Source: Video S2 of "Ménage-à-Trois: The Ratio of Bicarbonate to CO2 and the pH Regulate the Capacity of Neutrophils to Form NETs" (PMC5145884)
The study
The authors isolate neutrophils from the blood of healthy human donors, culture them in media that differ in bicarbonate, CO2 and pH, and examine release of neutrophil extracellular traps (NETs: extracellular decondensed chromatin decorated with cytoplasmic and granular proteins).

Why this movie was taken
It tests extracellular pH separately from bicarbonate and CO2. Neutrophils are in RPMI buffered with 20 mM HEPES, adjusted to pH 6.6 (top panel) or pH 7.8 (bottom panel); no NET inducer is listed for this movie. Sytox Green (5 µM, green) stains DNA; the paper says it marks only extracellular DNA or nuclei of necrotic cells. The grey image appears to be transmitted light (not stated). Live imaging methods mention maximum projection of Z-stacks and gamma correction. The movie opens with a title card naming the panels, which are separated by a white bar. Images every 10 min for 240 min; red numbers are minutes; scale bar 20 µm. Some file frames are repeats.

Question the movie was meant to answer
How do the cells and the Sytox Green signal look over time at each pH, and do the two panels differ?

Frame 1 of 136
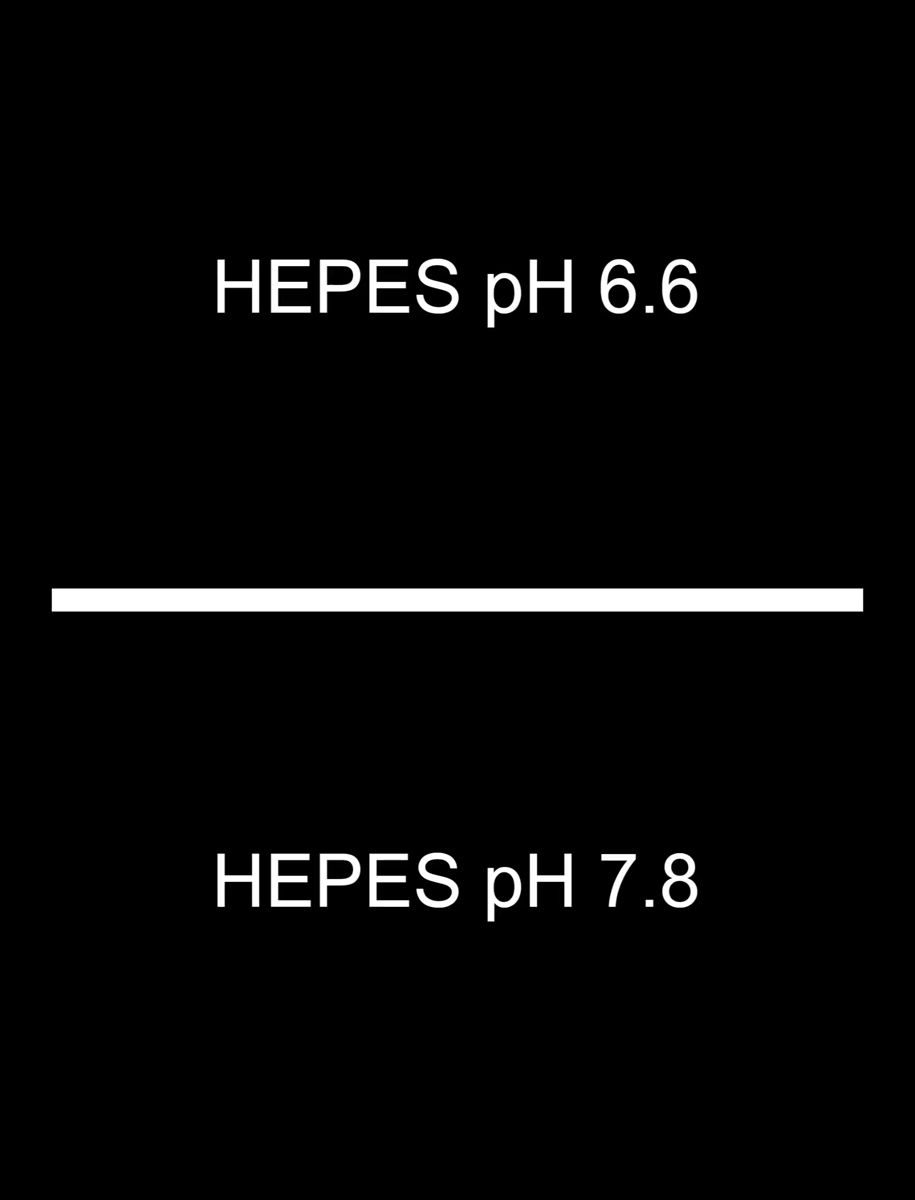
The system is the human blood neutrophil, a short-lived phagocyte with a lobed nucleus, granules packed with proteases and myeloperoxidase, and an NADPH oxidase that makes superoxide. In other work, neutrophils that form NETs decondense their chromatin, helped by elastase or by PAD4, which citrullinates histones; the nuclear envelope and then the plasma membrane give way, and chromatin carrying granule proteins spills out. Several of these steps are known to depend on pH: the oxidase exports electrons and needs proton efflux through channels to balance them, and acid outside opposes that efflux. Calcium entry and PAD4 activity also tend to fall in acid, so alkaline medium could plausibly favour NET release, though that is a prediction here.

The experiment holds HEPES constant and changes extracellular pH, 6.6 against 7.8, with no NET inducer listed, so any response would be spontaneous or driven by pH and handling. Sytox Green cannot cross an intact membrane, so its signal will report exposed DNA. Only its spread and texture can help separate NETs from a necrotic nucleus.

This frame is the title card naming the two conditions; no cells are visible, so the neutrophils' starting shape, adhesion and viability remain unknown.

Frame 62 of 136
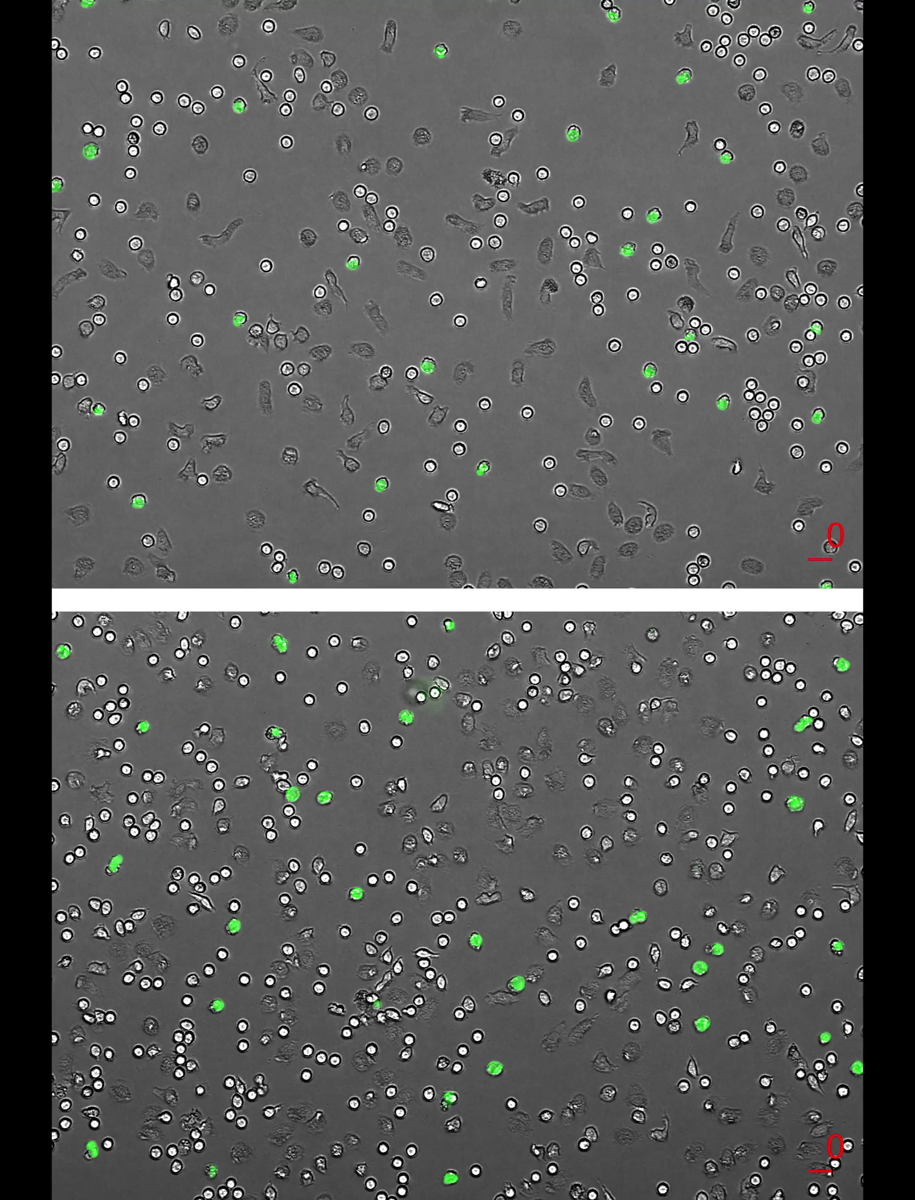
At the clock's zero, the neutrophils in both media are mostly alive, and many have already adhered: flattened, granular cells lie among small, round, refractile ones, which are probably unspread neutrophils, perhaps with some residual red cells. Adhesion involves integrins and actin, so neither pH has blocked that machinery. At pH 6.6 many cells are elongated, some with a narrow tail, suggesting front-rear polarity and crawling. At pH 7.8 more look broad, thin and irregular, as if spread flat, though this field is also more crowded.

Sytox marks only a minority of cells in each panel. Its signal is mostly compact, nucleus-sized and sometimes lobed, fitting leaky cells probably damaged during isolation better than NETs. Several labelled nuclei at pH 7.8 look fuller and rounder, possibly early chromatin swelling; one faint haze there could be out-of-focus or free DNA. This is the baseline, so later pH effects must be judged against these already permeable cells.

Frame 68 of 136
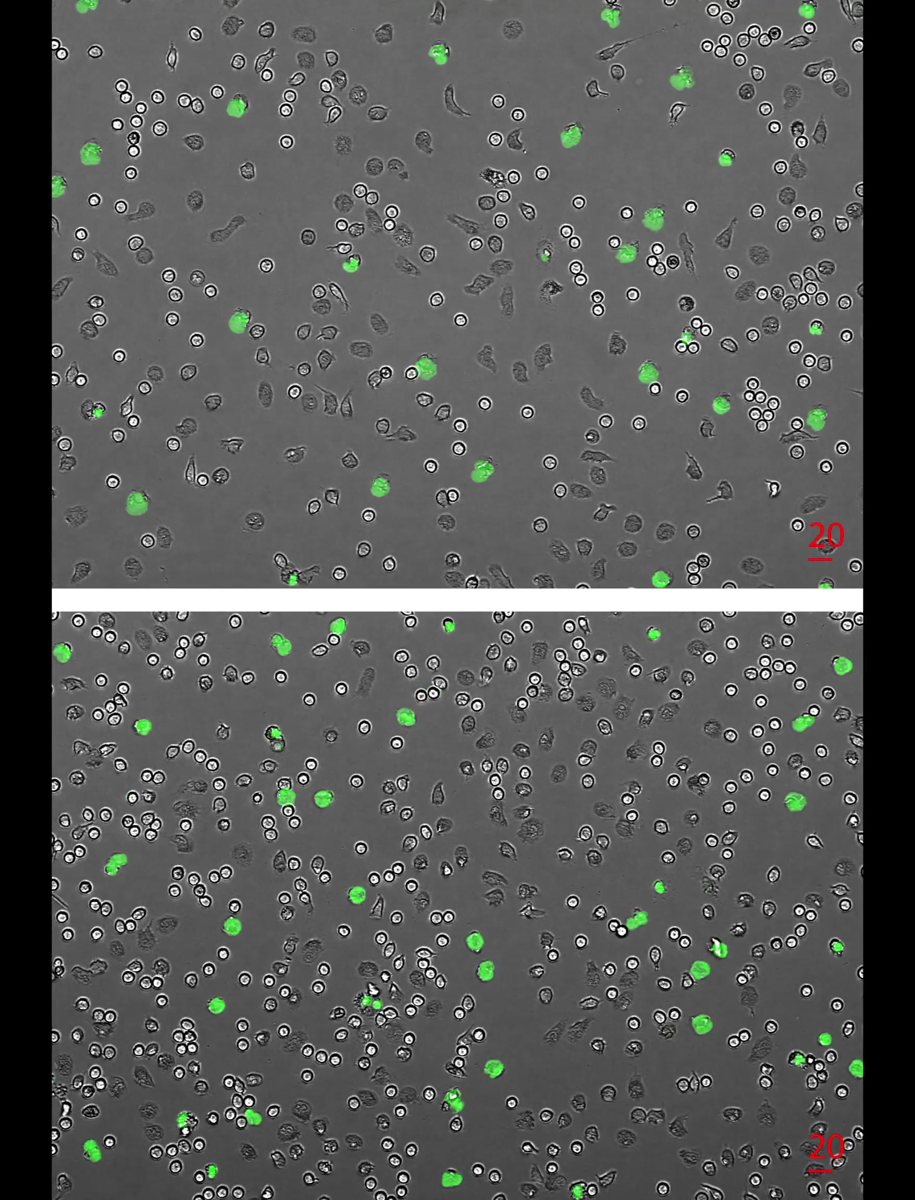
The chromatin of already leaky cells is unfolding in both media, so early swelling is not specific to alkaline pH. At pH 6.6, nuclei that were compact and lobed at zero gain about half their area again within 10 minutes and more than double it by 20, becoming broad, soft-edged discs. Nuclei at pH 7.8 began larger and grow about 1.6-fold, rounding up as they do. Mean Sytox falls only slightly, so the total signal of each nucleus rises; the same stain merely spreading out would not do this. Loosened chromatin probably offers the dye more binding sites, or the membranes grow leakier, although image processing makes intensities approximate. With the membrane breached, proteases clipping histones and altered ions could loosen chromatin passively. The discs stay in place without strands, so they do not yet show NET release.

Newly permeable cells are few at pH 6.6, about two, and more numerous at pH 7.8, about nine, several small and bright, though that field holds more cells. Most neutrophils in both still exclude Sytox, and spread ones change shape and position, so they remain motile. The earlier haze at pH 7.8 is gone by 10 minutes, suggesting drifting or out-of-focus material.

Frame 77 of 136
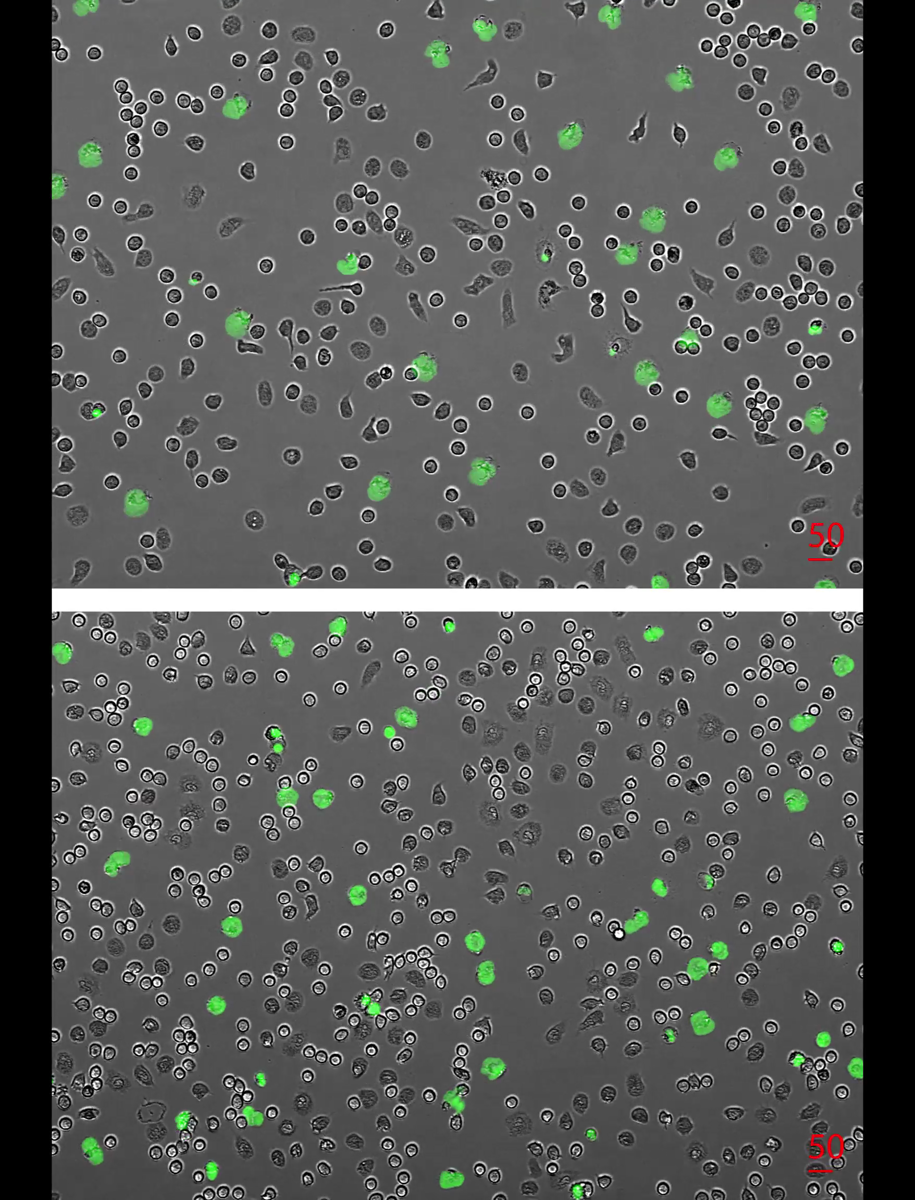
One broad, spread neutrophil at pH 7.8 has changed state without yet leaking: between 30 and 40 minutes its granular texture disappears, leaving a smooth, pale cell with a sharp, ragged outline that still excludes Sytox at 50. Its granules and cytoskeleton have probably been reorganised or lost while the plasma membrane holds, an order described early in NETosis elsewhere, though a single cell could also be swelling toward necrosis.

Other neutrophils lose membrane integrity a few at a time. By 50 minutes about half a dozen more signals have appeared at pH 7.8, mostly small and bright, against about three at pH 6.6. The alkaline field is more crowded, so this is at most a weak hint of faster permeabilisation. One cell at pH 7.8 shows only faint Sytox inside an intact outline, perhaps as its membrane begins to leak.

Once exposed, chromatin has so far loosened faster in acid: nuclei labelled from the start have grown about 3.4-fold in area at pH 6.6 against 2.2-fold at pH 7.8, where they stay brighter. No strands suggest NETs.

Living neutrophils remain motile, with tailed cells at pH 6.6 and broad, flattened ones at pH 7.8. The duller round cells at pH 7.8 probably reflect a focus shift.

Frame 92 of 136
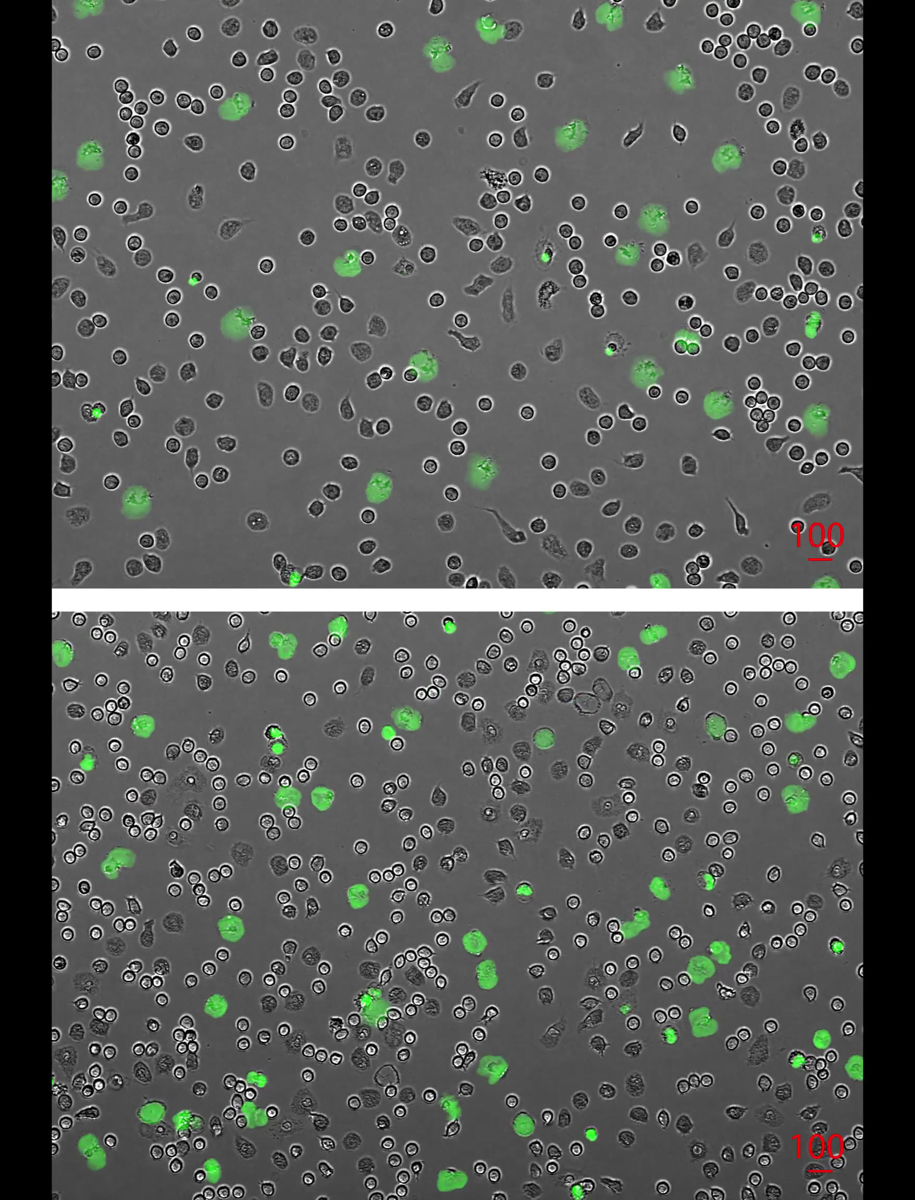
Broad, spread neutrophils at pH 7.8 are now repeating the smooth-outline change, and the first to show it has let Sytox in. That cell stays dye-free to 60 minutes, fills faintly at 70 and brightens by 80, so its membrane held for about 30 minutes. Three more lose their granular texture at 70 to 80 minutes; Sytox then fills most of each cell 10 to 20 minutes later and brightens by 100. Other smooth outlines still exclude the dye. This order suggests that chromatin had already spread through the cell before the plasma membrane leaked, as described for NETosis elsewhere (PMC6138659). Swelling necrosis remains possible, since the DNA mostly stays within the cell outline, and one cell that turned smooth at 90 shows a compact, bright nucleus at 100, so the smooth stage alone does not prove decondensation.

In one cluster, a diffuse Sytox patch expands beside compact signals, the best candidate yet for chromatin escape. Other soft patches appear for a single time point, as at 80 and 90 minutes, probably drifting dead cells or DNA.

At pH 6.6, about one new, compact signal appears, while the old discs mainly blur and dim. Many cells there remain intact, some elongated with long tails. The earlier weak hint of faster permeabilisation in alkaline medium is therefore stronger, though crowding still complicates comparison.

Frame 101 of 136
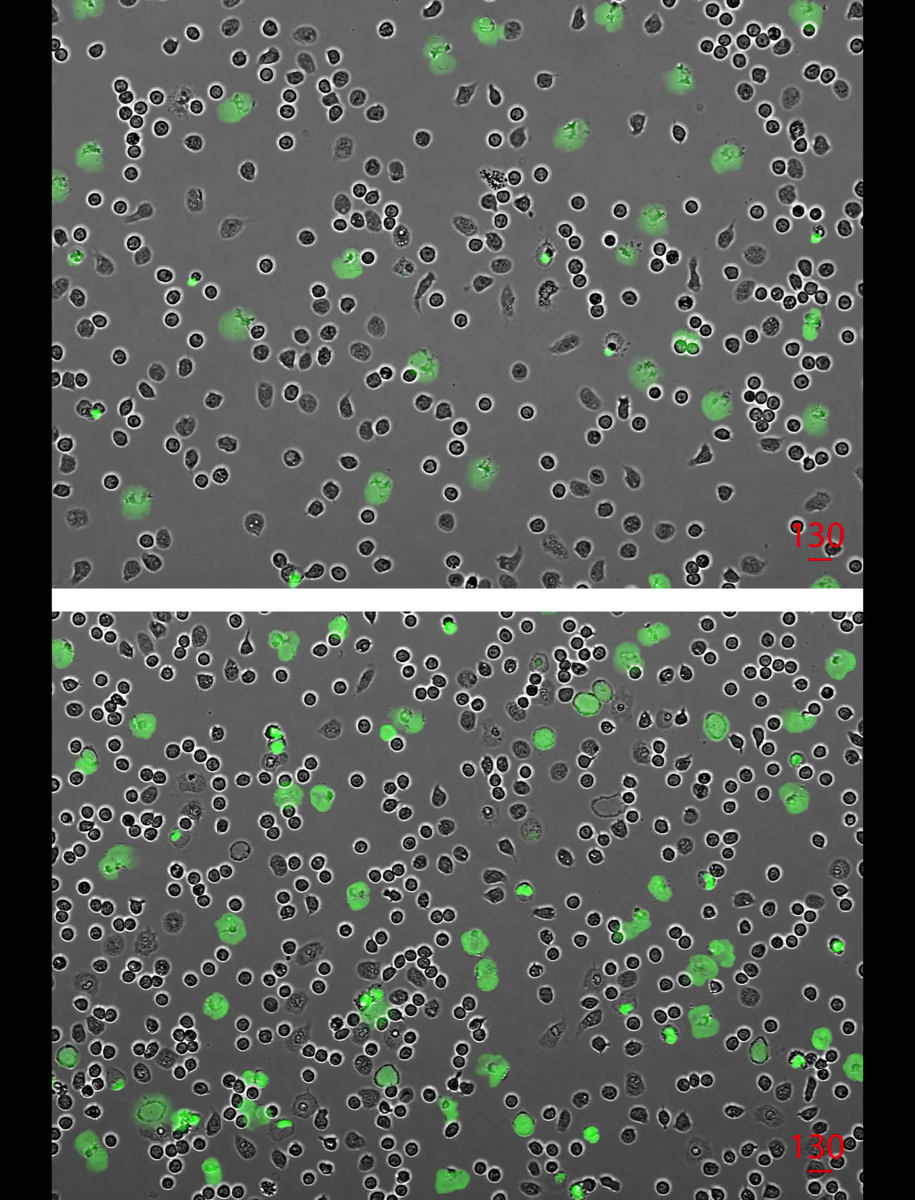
At pH 7.8, more spread neutrophils repeat the smooth-outline death seen since 40 minutes, which makes it look like a program rather than random leakage. The two adjoining smooth cells still exclude Sytox at 110 minutes, fill evenly and faintly at 120, and brighten by 130. Another goes from granular to smooth by 110 and fills by 130, while one that smoothed at 120 remains dye-free. Loss of granular texture therefore precedes permeability by roughly 10 to 20 minutes or more, and the cell-wide filling suggests that chromatin had already left a compact nucleus, as in NETosis elsewhere. Necrotic swelling is not excluded.

One earlier filled cell gains a Sytox halo past its outline at 110 minutes, and the halo persists to 130, so chromatin is probably escaping rather than merely going out of focus.

This is not the only death under way: several other cells at pH 7.8, some still broad and granular, instead gain a small, bright patch confined to the nucleus, so their membranes fail before chromatin disperses.

At pH 6.6, about one new compact signal appears, old discs stay diffuse, and no smooth-outline deaths are evident.

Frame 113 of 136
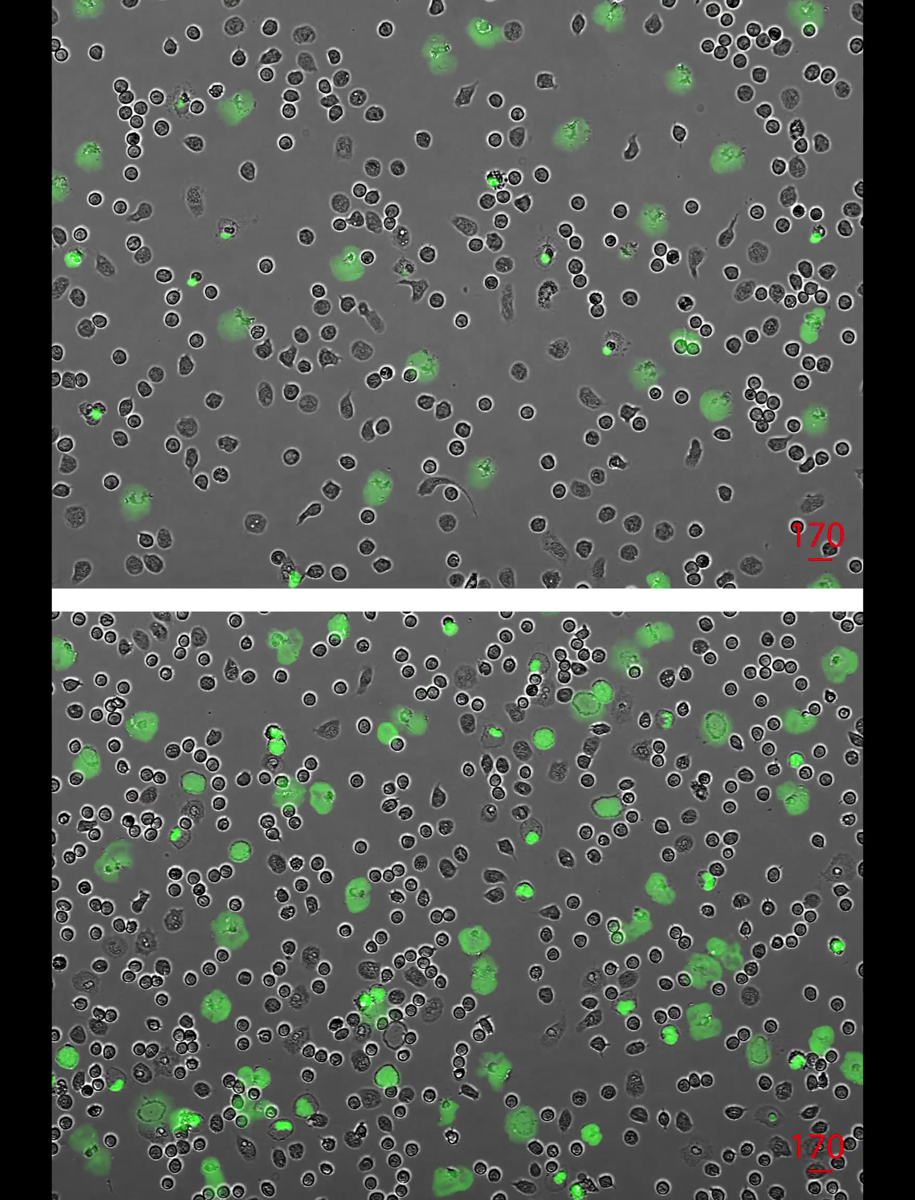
At pH 7.8, more neutrophils complete the smooth-outline death, and chromatin now probably passes beyond the cell boundary in several. The smooth cell that excluded Sytox at 130 minutes fills faintly by 150 and brightly by 160 to 170, and a smaller one elsewhere begins filling at 140. One spread, granular cell is smooth and already faintly filled 10 minutes later, so the lag before membrane failure varies. Several cells filled earlier have Sytox halos outside their outlines, which persist through the brief focus shift near 150 minutes. The release is mostly local and cloud-like, but one nucleus leaky from the start has drawn out into a smooth plume about 30 µm long.

The second death mode continues: other cells, many spread and granular, gain small, bright, compact nuclei, probably by late apoptosis or necrosis. One turns smooth and pale at 140 yet shows a compact, lobed nucleus at 150, so the two routes share that appearance.

The few new deaths at pH 6.6 are compact, in shrunken or coarse-textured cells, while tailed neighbours keep crawling. One old disc there loses most of its Sytox, so DNA can also disperse or be digested in acid once a cell is leaky. The panels still differ in how cells die, which crowding alone would not readily explain.

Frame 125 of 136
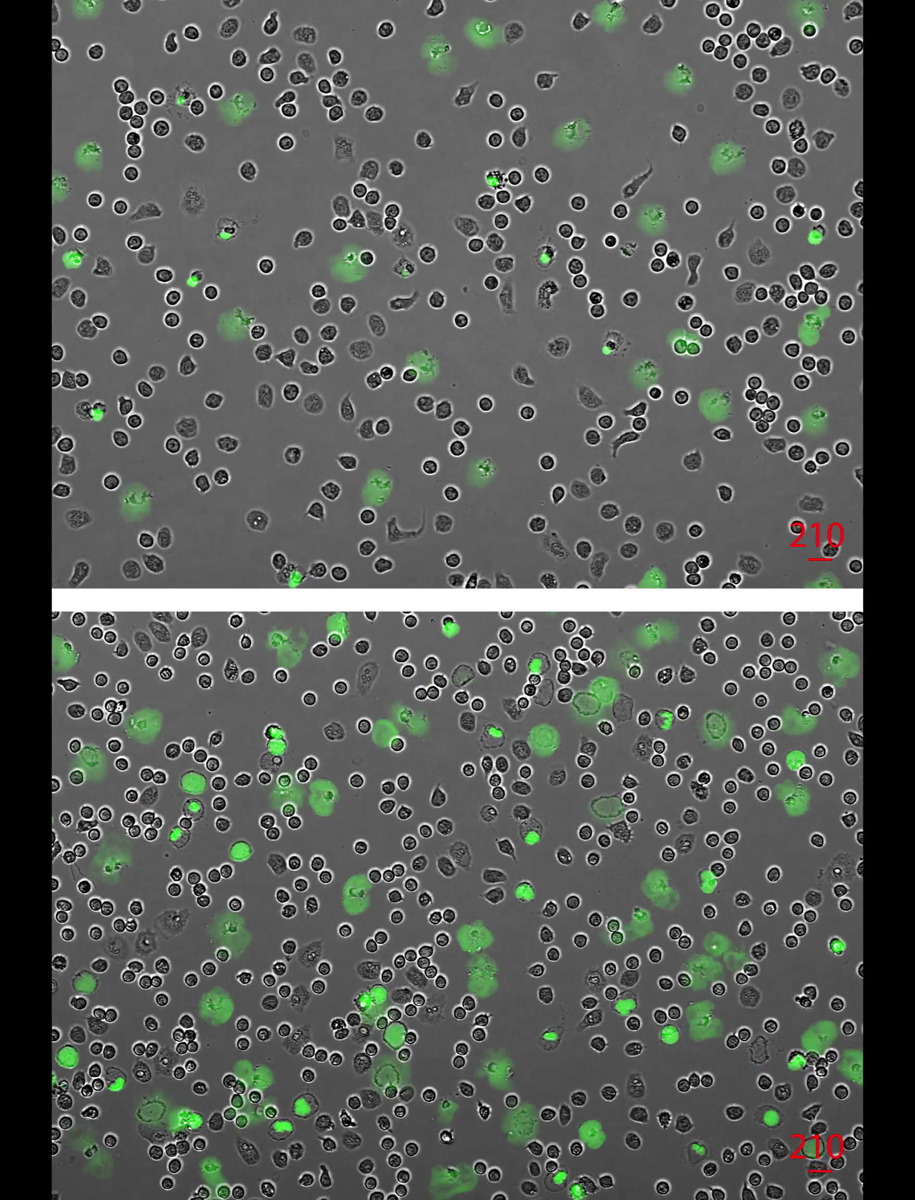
At pH 7.8, neutrophils that completed the smooth-outline death are now losing concentrated DNA from within their outlines, the strongest sign so far that chromatin is being released. One brightly filled cell becomes a wider, fainter cloud around a persistent outline between 170 and 180 minutes. Another oval cell loses nearly all its Sytox over about the same interval, leaving a pale ghost, while a third fades gradually and is faint by 210. Nearby labelled cells keep their signal, so bleaching alone is unlikely; chromatin probably spread out or drifted away, although nuclease digestion could contribute. No strands are visible.

New cells are still entering this sequence: a smooth cell that excluded Sytox at 170 fills by 210, and other smooth outlines are newly faint or still unlabelled. Compact deaths continue beside them.

At pH 6.6, the labelled population is nearly static, apart from a small compact signal that enlarges, and tailed neutrophils still crawl and change shape. Acid has therefore not stopped motility, yet these cells show no comparable smooth-outline death.

